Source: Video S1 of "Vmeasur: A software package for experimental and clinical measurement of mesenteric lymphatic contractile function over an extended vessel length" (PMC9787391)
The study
The authors inject blue dye under the serosa of the bowel wall of anaesthetised, ventilated male Sprague-Dawley rats, film the draining mesenteric lymphatics under a surgical stereomicroscope, and develop an R package that measures vessel width in the videos.

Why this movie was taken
It is the example raw recording used to demonstrate the analysis. A loop of small intestine with its mesentery lies on moist white gauze, lit from above with white LEDs. Blue is dye inside a lymphatic (Evans Blue, Trypan Blue or Patent Blue; which one is not stated for this video). The bowel is at the lower border; the root of the mesentery is beyond the top. Saturated white spots are light reflections. Single colour panel, 25x, 1024 x 768 pixels, 13.7 µm per pixel (about 1.4 x 1.1 cm), recorded at 22 frames per second for about 30 s; many frames in the file are duplicates. No printed clock or scale bar.

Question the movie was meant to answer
How does the width of the dye-filled lymphatic behave over time, and how does this compare between positions along its length?

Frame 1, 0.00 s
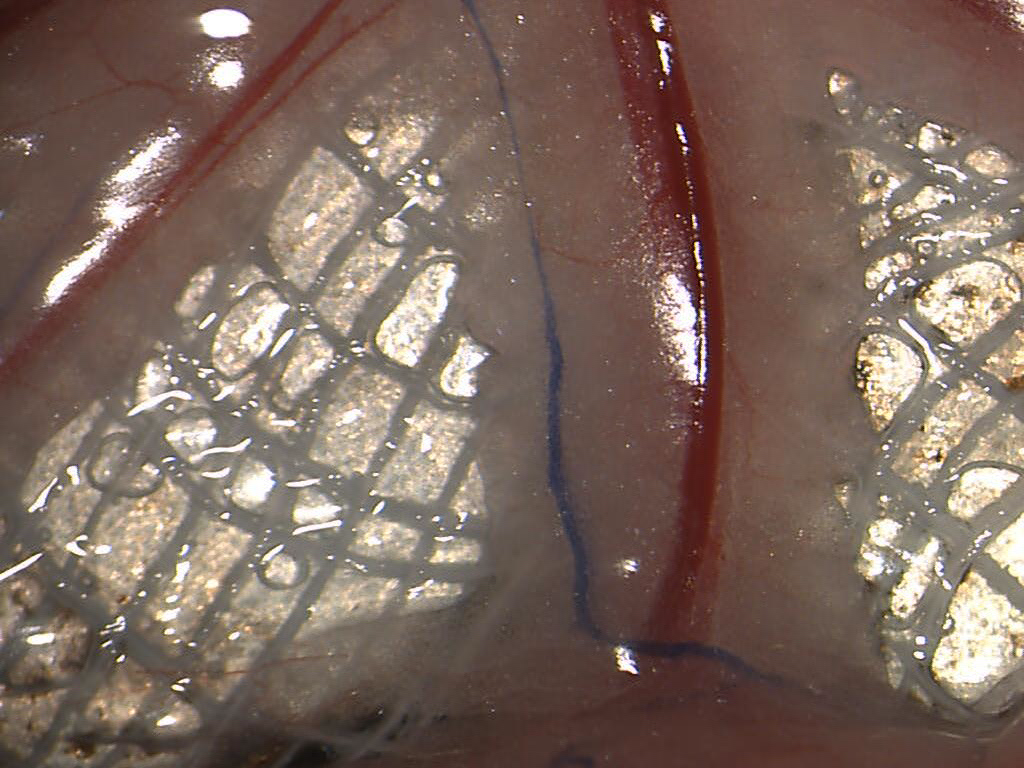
A mesenteric collecting lymphatic is carrying dyed lymph from the bowel wall toward the root of the mesentery. It runs along the bowel border, then turns up through the fatty strip beside a large blood vessel bundle, probably a paired artery and vein; on either side the membrane is thin enough to show the gauze. A second lymphatic holds a little dye beside the neighbouring blood vessels.

Rat collecting lymphatics are known to be chains of lymphangions, short muscular chambers separated by one-way valves. Stretch and pacemaker activity depolarise the muscle, calcium enters, and the chamber squeezes lymph onward while the upstream valve prevents backflow. It then relaxes and refills. Filling pressure, outflow resistance and flow-induced nitric oxide tune the rate and strength. The recording tests how often and how strongly each position narrows, and whether neighbouring positions contract together or in sequence.

At this moment dye forms an unbroken column, so uptake and transport have already occurred. The lumen is roughly 160-200 µm wide in the middle and lower mesenteric stretch and along the bowel, and only about half that toward the root. The narrow part may be contracted, poorly filled or simply smaller, and one frame cannot separate these. Dye outlines the lumen rather than the muscular wall, and no valves are clearly resolved.

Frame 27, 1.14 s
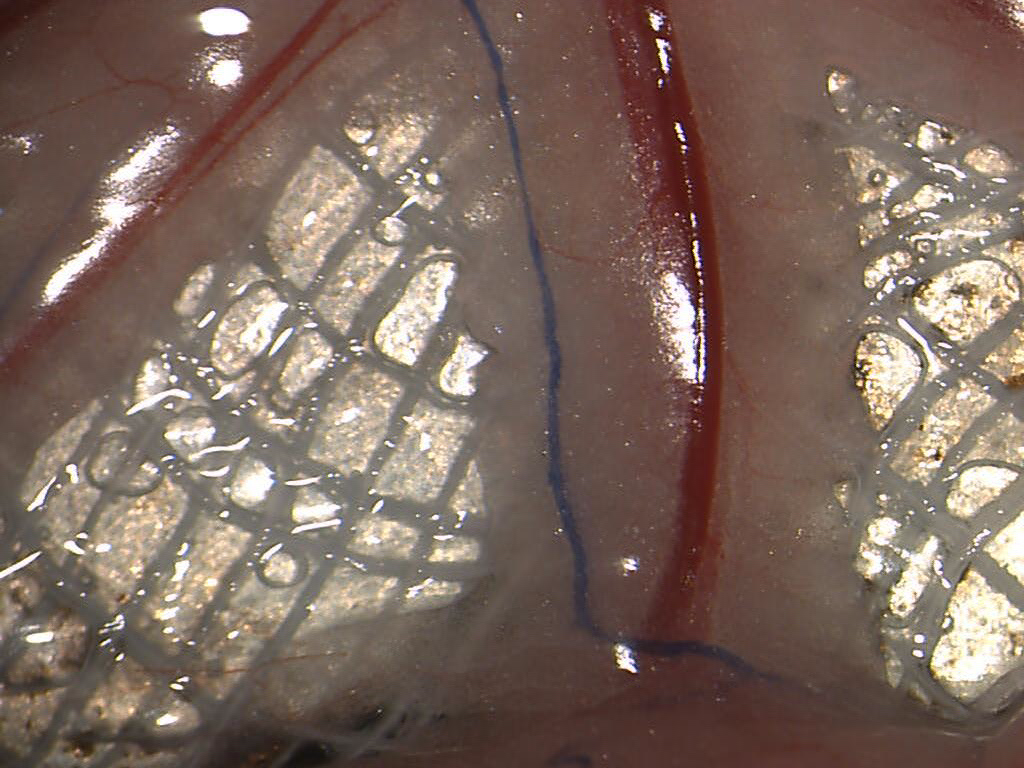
The mesenteric lymphatic is filling toward the root while the stretch below narrows slightly. The thread-like lumen toward the root starts to widen and darken at about 0.5 s, from roughly 80-100 µm to 110-120 µm by 1.14 s, with about twice as much dye. Over the same second the middle stretch slims by less than a tenth and the lower vertical stretch begins to slim after it, while the bend along the bowel barely changes. Neighbouring blood vessels keep their width, so this is not movement or refocusing.

The narrow stretch was therefore not just a smaller vessel; it was contracted or underfilled. Probably its muscle was relaxing after a contraction, while weak upstream contraction helped push lymph through an open valve. Passive distension by the arriving lymph could look the same, since dye shows the lumen, not muscle tone. Opposite width changes argue against simultaneous contraction along the whole vessel.

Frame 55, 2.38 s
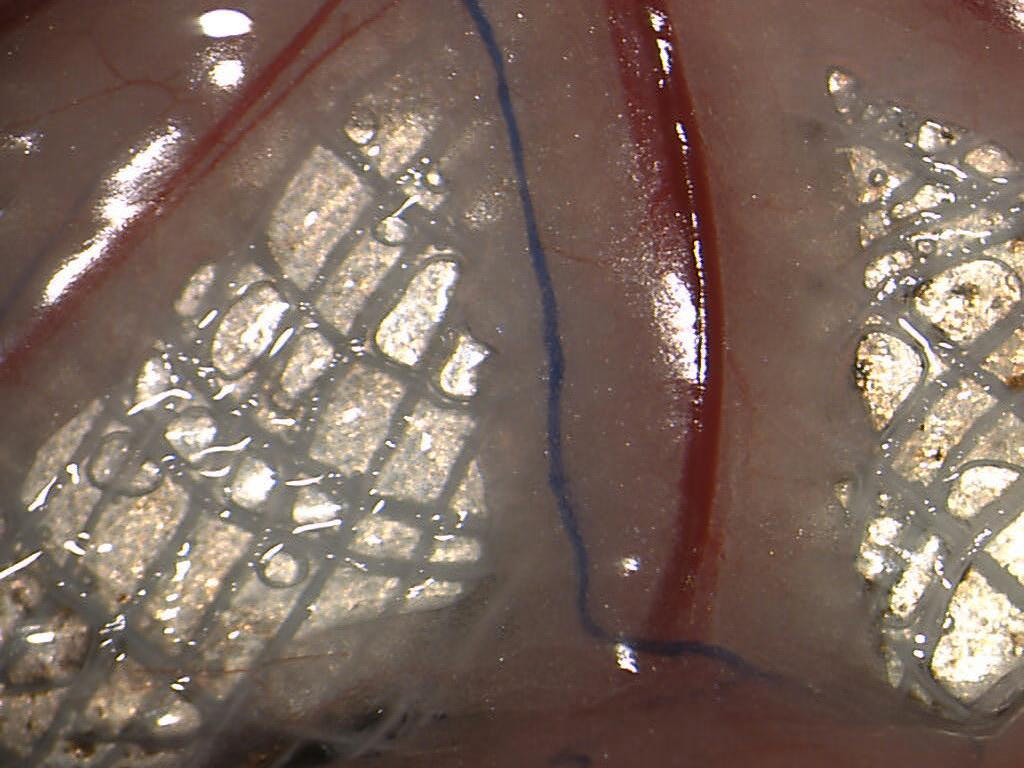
The lymphatic's root side is mainly in a filling phase. Its lumen keeps widening and darkening, from roughly 110-120 µm to about 145-160 µm, and wider next to the middle stretch. The middle stretch also regains width, so its earlier slimming was brief. Nearer the bowel, the lower vertical stretch slims further, from about 180 to 160 µm, after the middle did, while the bend hardly changes. The large blood vessels hold their width, so these changes belong to the lymphatic.

The lymphangions toward the root are probably in diastole: calcium falls in their muscle, the wall relaxes, and lymph from below distends it. Closed valves downstream would help hold that lymph, but neither valves nor flow direction can be seen here. The lower stretch narrows while the middle and root side fill, which fits a weak contraction moving bowelward and delivering lymph upward, together with relaxation above. In other rat mesenteric lymphatics, such stretch helps trigger the next contraction, but none has begun here.

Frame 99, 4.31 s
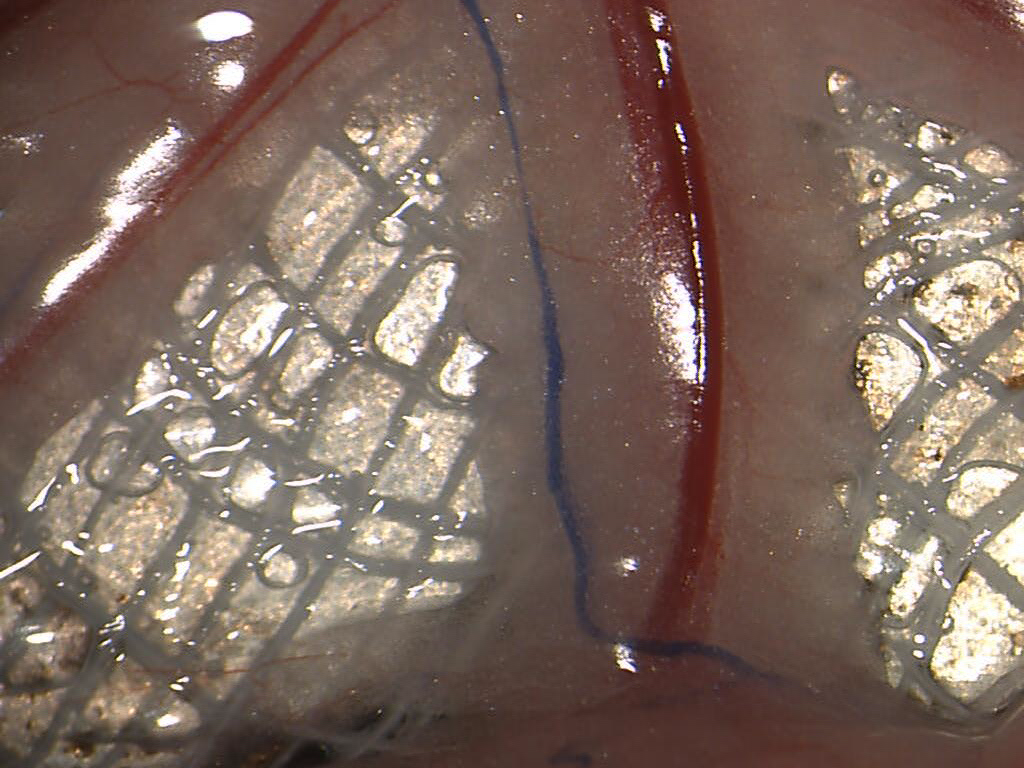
The root-side lymphangions have gone from filling to contracting. Their lumen stays broad until about 3.2 s, then shrinks from roughly 145-185 µm to about 110-145 µm by 4.31 s. The narrowing is not simultaneous: the part midway between the visible rootward end and the middle stretch leads, and both ends follow within about half a second. Meanwhile the middle stretch stays full and the part below it toward the bowel widens modestly; the bend and blood vessels barely change.

Narrowing beside a well-filled upstream column is hard to explain by lack of lymph, so this is probably systole: an action potential spreads through coupled muscle cells, calcium enters and the wall squeezes. Spread both ways would suggest a pacemaker midway, though lymph displaced into the ends could also delay their narrowing. It also makes contraction the better explanation for the thread-like lumen at 0 s.

Expelled lymph should go rootward if the upstream valve closes. The widening below could be that segment's own diastolic filling or some backflow; dye width alone cannot distinguish them. The second lymphatic, beside the neighbouring blood vessels, loses its faint dye at about the same time.

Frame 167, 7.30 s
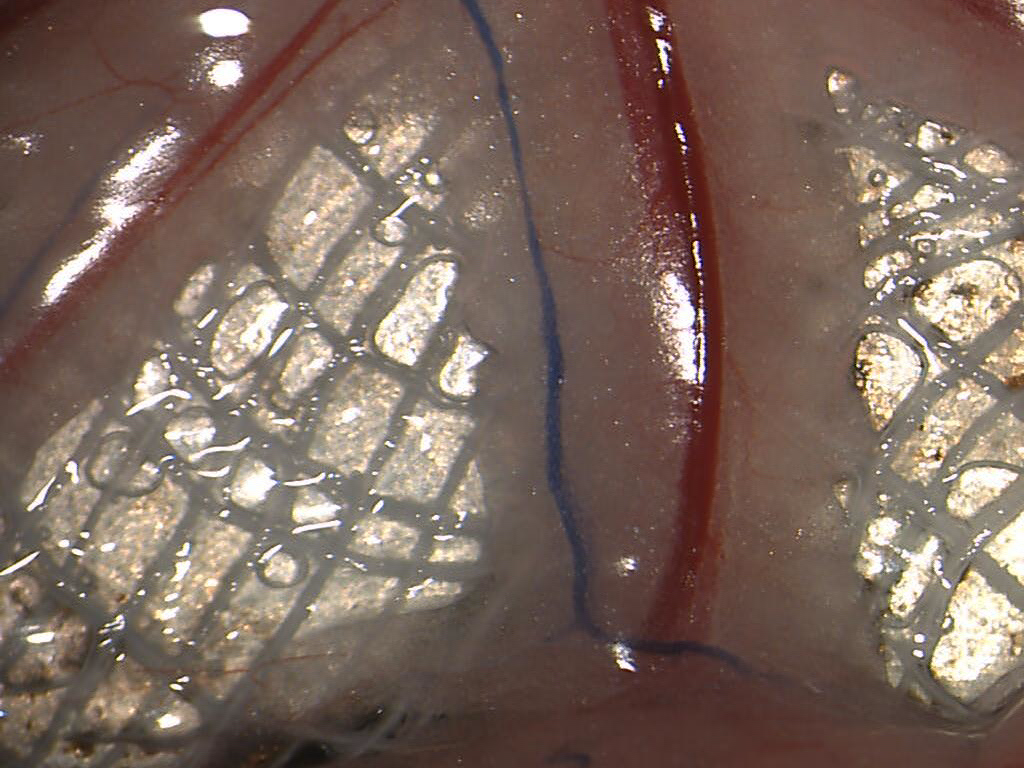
The root-side lymphangions complete their contraction, stay nearly empty, then refill. Their lumen thins further after 4.31 s and remains a thread until about 6 s, then widens and darkens to roughly 115-165 µm by 7.30 s. The muscle is probably repolarising and relaxing while lymph enters from below. The middle stretch keeps its full width throughout, so inflow from the bowel side probably replaces what it passes on, though flow direction is not visible.

Refilling began near 0.6 s before and near 6 s now, which suggests a cycle of 5-6 s.

At the bend a faint side branch fills with dye from about 6 s, probably a tributary joining there. The segment along the bowel starts to thin and pale at about 7 s, as the root side fills.

The second lymphatic, beside the neighbouring mesenteric blood vessels, darkens again from about 5.3-5.8 s, first at its bowelward end and then toward the root. It either receives a new bolus of dyed lymph or relaxes after emptying; those blood vessels hold still, so a shift of the tissue is unlikely.

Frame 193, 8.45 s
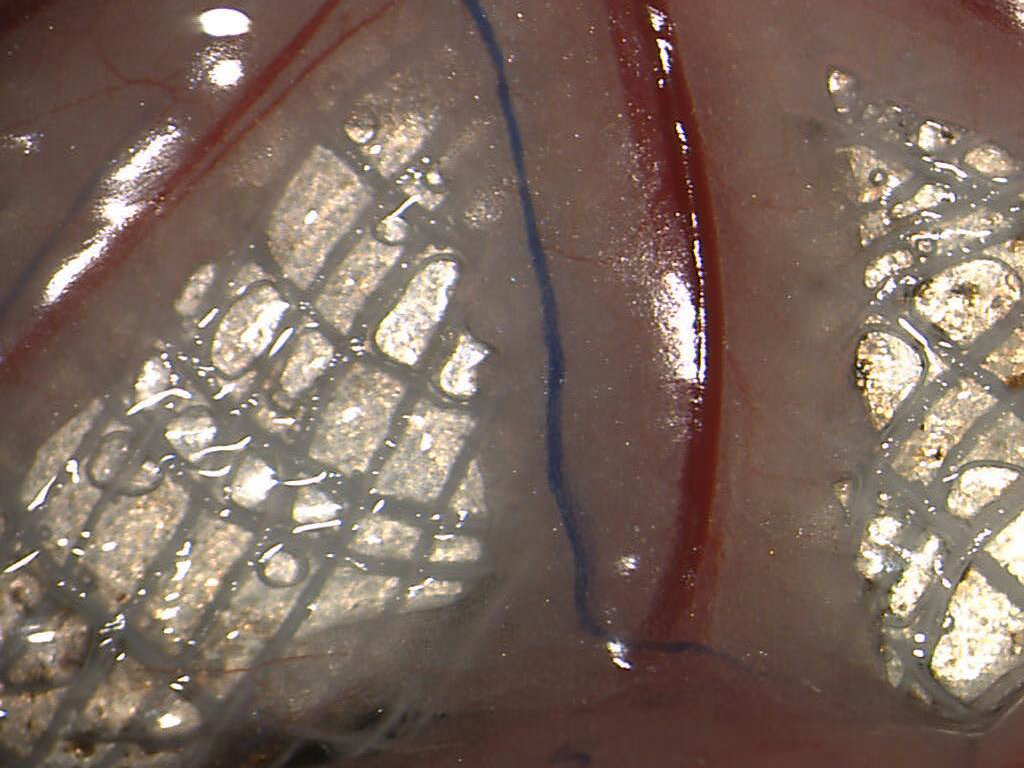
The bowel-side segment of the lymphatic now empties while the lymphangions toward the root keep filling. The stretch along the bowel, which barely changed in earlier cycles, is already paling at 7.3 s, has lost about half of what it will lose by 7.7 s, and is still thinning at 8.45 s, when its lumen has gone from roughly 200 to 145-150 µm. Its far end is then barely traceable, and the faint spur at the bend, probably a tributary, has faded.

This is probably systole in that segment, pushing its lymph into the vertical stretch. It narrows almost together along its length. Meanwhile the root-side lumen widens further, toward about 145-185 µm, as relaxing muscle nears the end of filling; the middle stretch stays full. Contraction near the bowel during root-side diastole would fit segments working out of phase.

The bowel edge and the tissue surface at the bend also shift slightly, so gut movement may have compressed or tilted this segment; dye width alone cannot exclude that. The large blood vessels hold their width.

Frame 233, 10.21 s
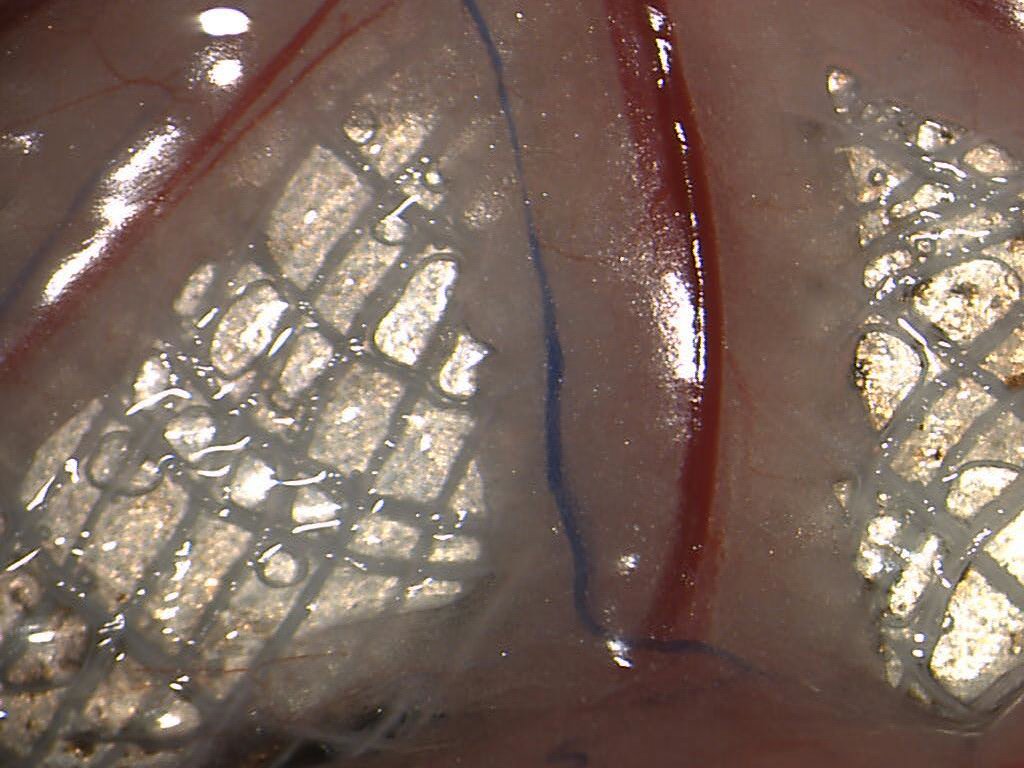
The root-side lymphangions enter another systole, while the bowel-side segment refills. The root-side lumen is still broad until about 8.8 s, narrows visibly by 9.3 s, then shrinks from roughly 145-185 µm to 100-145 µm by 10.21 s. The part midway along the root side again leads, with the rootward end and the part next to the middle stretch following within about half a second. This onset comes about 5.6 s after the last, supporting the 5-6 s cycle, or roughly 11 contractions per minute if it holds. The muscle probably fires once filling has stretched it and its pacemaker has recovered.

The narrowing reaches down toward the middle stretch but fades out at a persistent bulge, below which the column stays full. The bulge may be a valve sinus, with the closed valve blocking backflow, though no leaflets are visible and a limit to electrical spread between muscle cells could look similar.

Along the bowel, the segment is emptiest near 9 s and dye becomes traceable further out again by 10.21 s, so that emptying was reversible. Relaxation and refilling fit, but release from gut compression remains possible.

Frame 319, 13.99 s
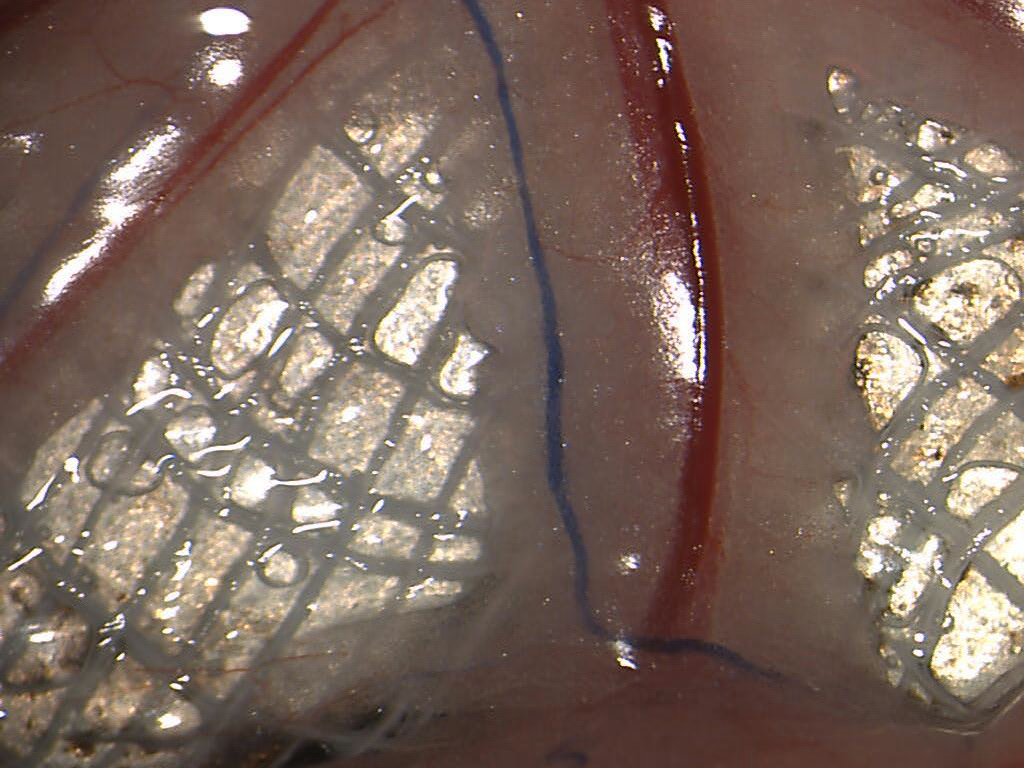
The root-side lymphangions finish their systole, stay nearly empty, then relax and refill for a third time. Their lumen thins until it is barely traceable at 11.5 s, begins to darken around 12.1 s, then widens fastest between 12.7 and 13.4 s, reaching roughly 140-180 µm by 13.99 s. Refilling has now begun near 0.6, 6 and 12 s, so the cycle holds at 5.5-6 s, or 10-11 per minute. The two ends of the root-side stretch fill first and the part midway, which contracted first, fills last.

While the root side is empty, the column still ends at the bulge, although the narrowing reaches slightly further down onto it than in the first systole. The bulge blends into an even column once lymph fills above it. This recurrence fits a valve sinus, but the shifting edge shows that width alone does not fix the valve's place.

Above the bend, the vertical stretch slims by about 10-20% as the root side fills, so upstream contraction probably helps fill it. The bowel-side segment has refilled further out, and a faint dyed line shows along the bowel border on the other side of the bend, probably a filling tributary.

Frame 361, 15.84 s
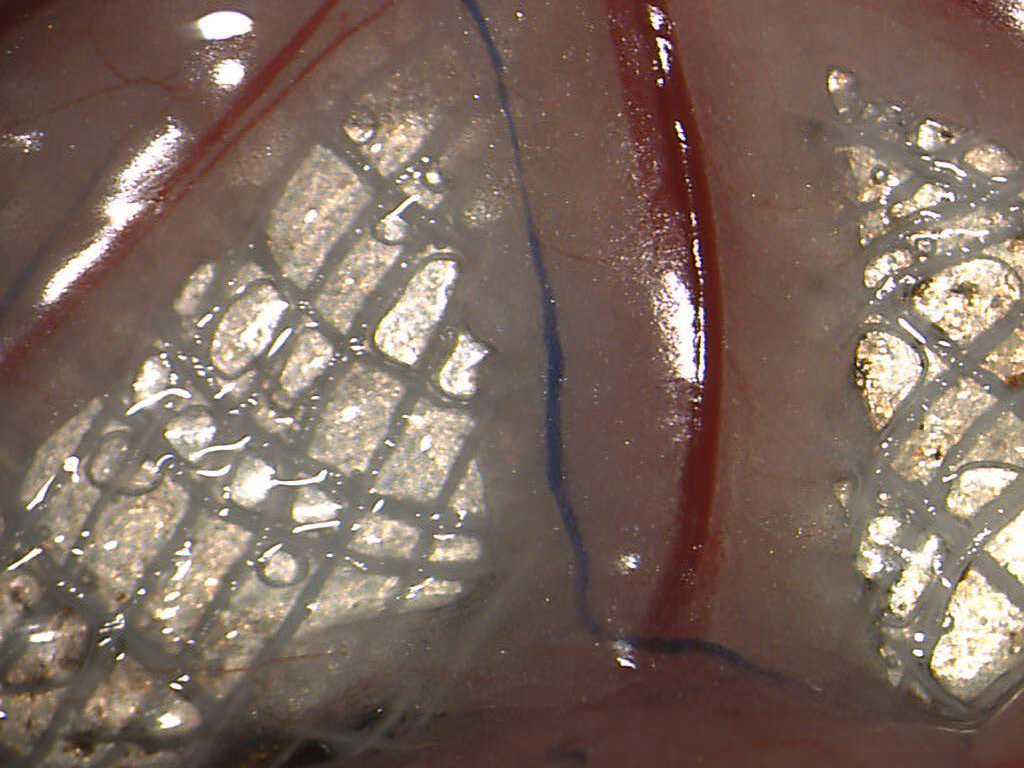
The root-side lymphangions enter a third systole seen from its start. Their lumen stays broad until about 14.9 s, narrows clearly by 15.4 s, and by 15.84 s is roughly 95-135 µm above the bulge, below which the column stays full. Onsets near 3.2, 8.8 and 14.9 s give a contraction interval of about 6 s, so the pacemaker driving this muscle looks fairly regular. The part midway along the root side again narrows first, the rootward end about 0.2 s later and the part beside the bulge about 0.5 s later. Contraction is probably spreading both ways from midway, though displaced lymph could hold the ends open longer.

The second lymphatic, beside the neighbouring blood vessels, pales along its length from about 14.7 s, almost together with the main vessel, while those blood vessels hold still. It stayed full through the main vessel's systole at 9 s, so it is probably contracting on its own, slower timing, although dilution of its dye could look similar.

The bowel-side segment stays filled, so it does not contract with the root side here.

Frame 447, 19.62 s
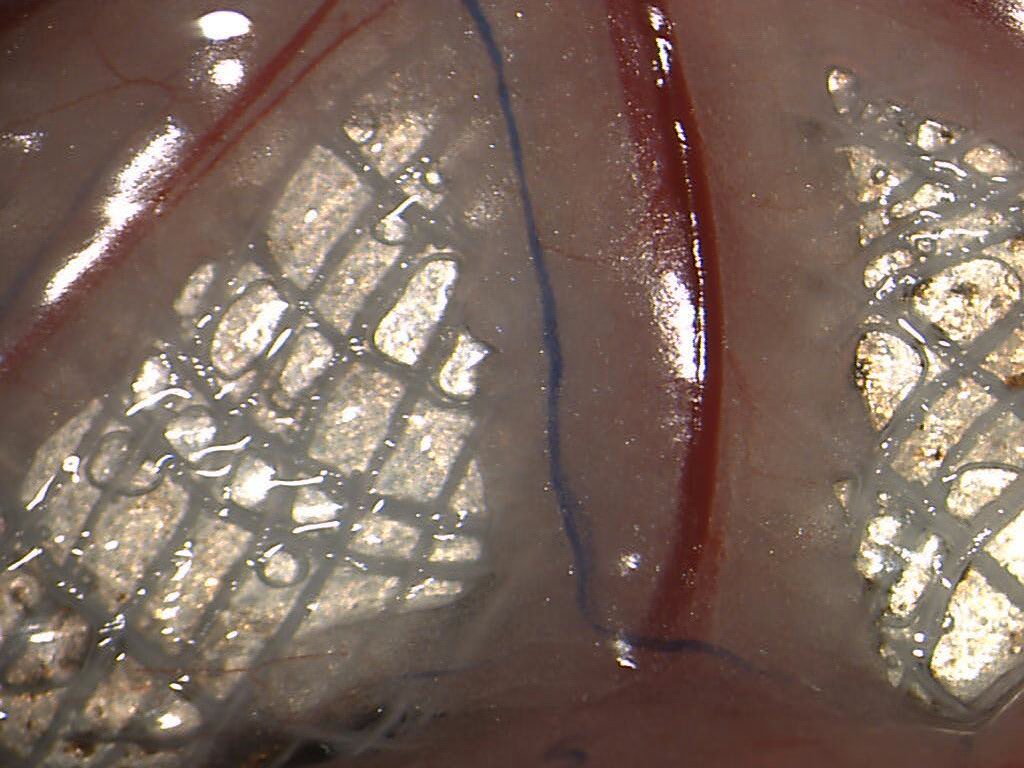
The lymphatic's third systole does not stop at the bulge: narrowing now passes through it and down the vessel toward the bowel. After the root side collapses at 15.4-16 s, the bulge narrows near 16.6 s, the lower end of the middle stretch near 17.5 s and the bowel-side segment near 18.4 s. The middle stretch loses about a quarter of its width, starting while the root side is still emptying, and is thinnest near 18.5-19.5 s. In the two earlier systoles it stayed full.

The simplest reading is that excitation crossed the bulge this time and ran bowelward, so the bulge is not a fixed electrical barrier. This is slower than the roughly 10 mm/s reported for lymphatic electrical waves (PMC12148206), so stepwise triggering, separate pacemakers or transfer of lymph into the relaxing root side may contribute.

The root-side lumen is barely traceable near 17.1 s, starts darkening around 17.7-18.1 s, and reaches roughly 125-170 µm. Refilling has now begun near 0.6, 6, 12 and 18 s, about 10 contractions per minute.

Along the bowel, the segment thins less deeply than at 9 s; gut movement could also compress it. Across the bend, the dyed line along the bowel border returns, probably a filling tributary.

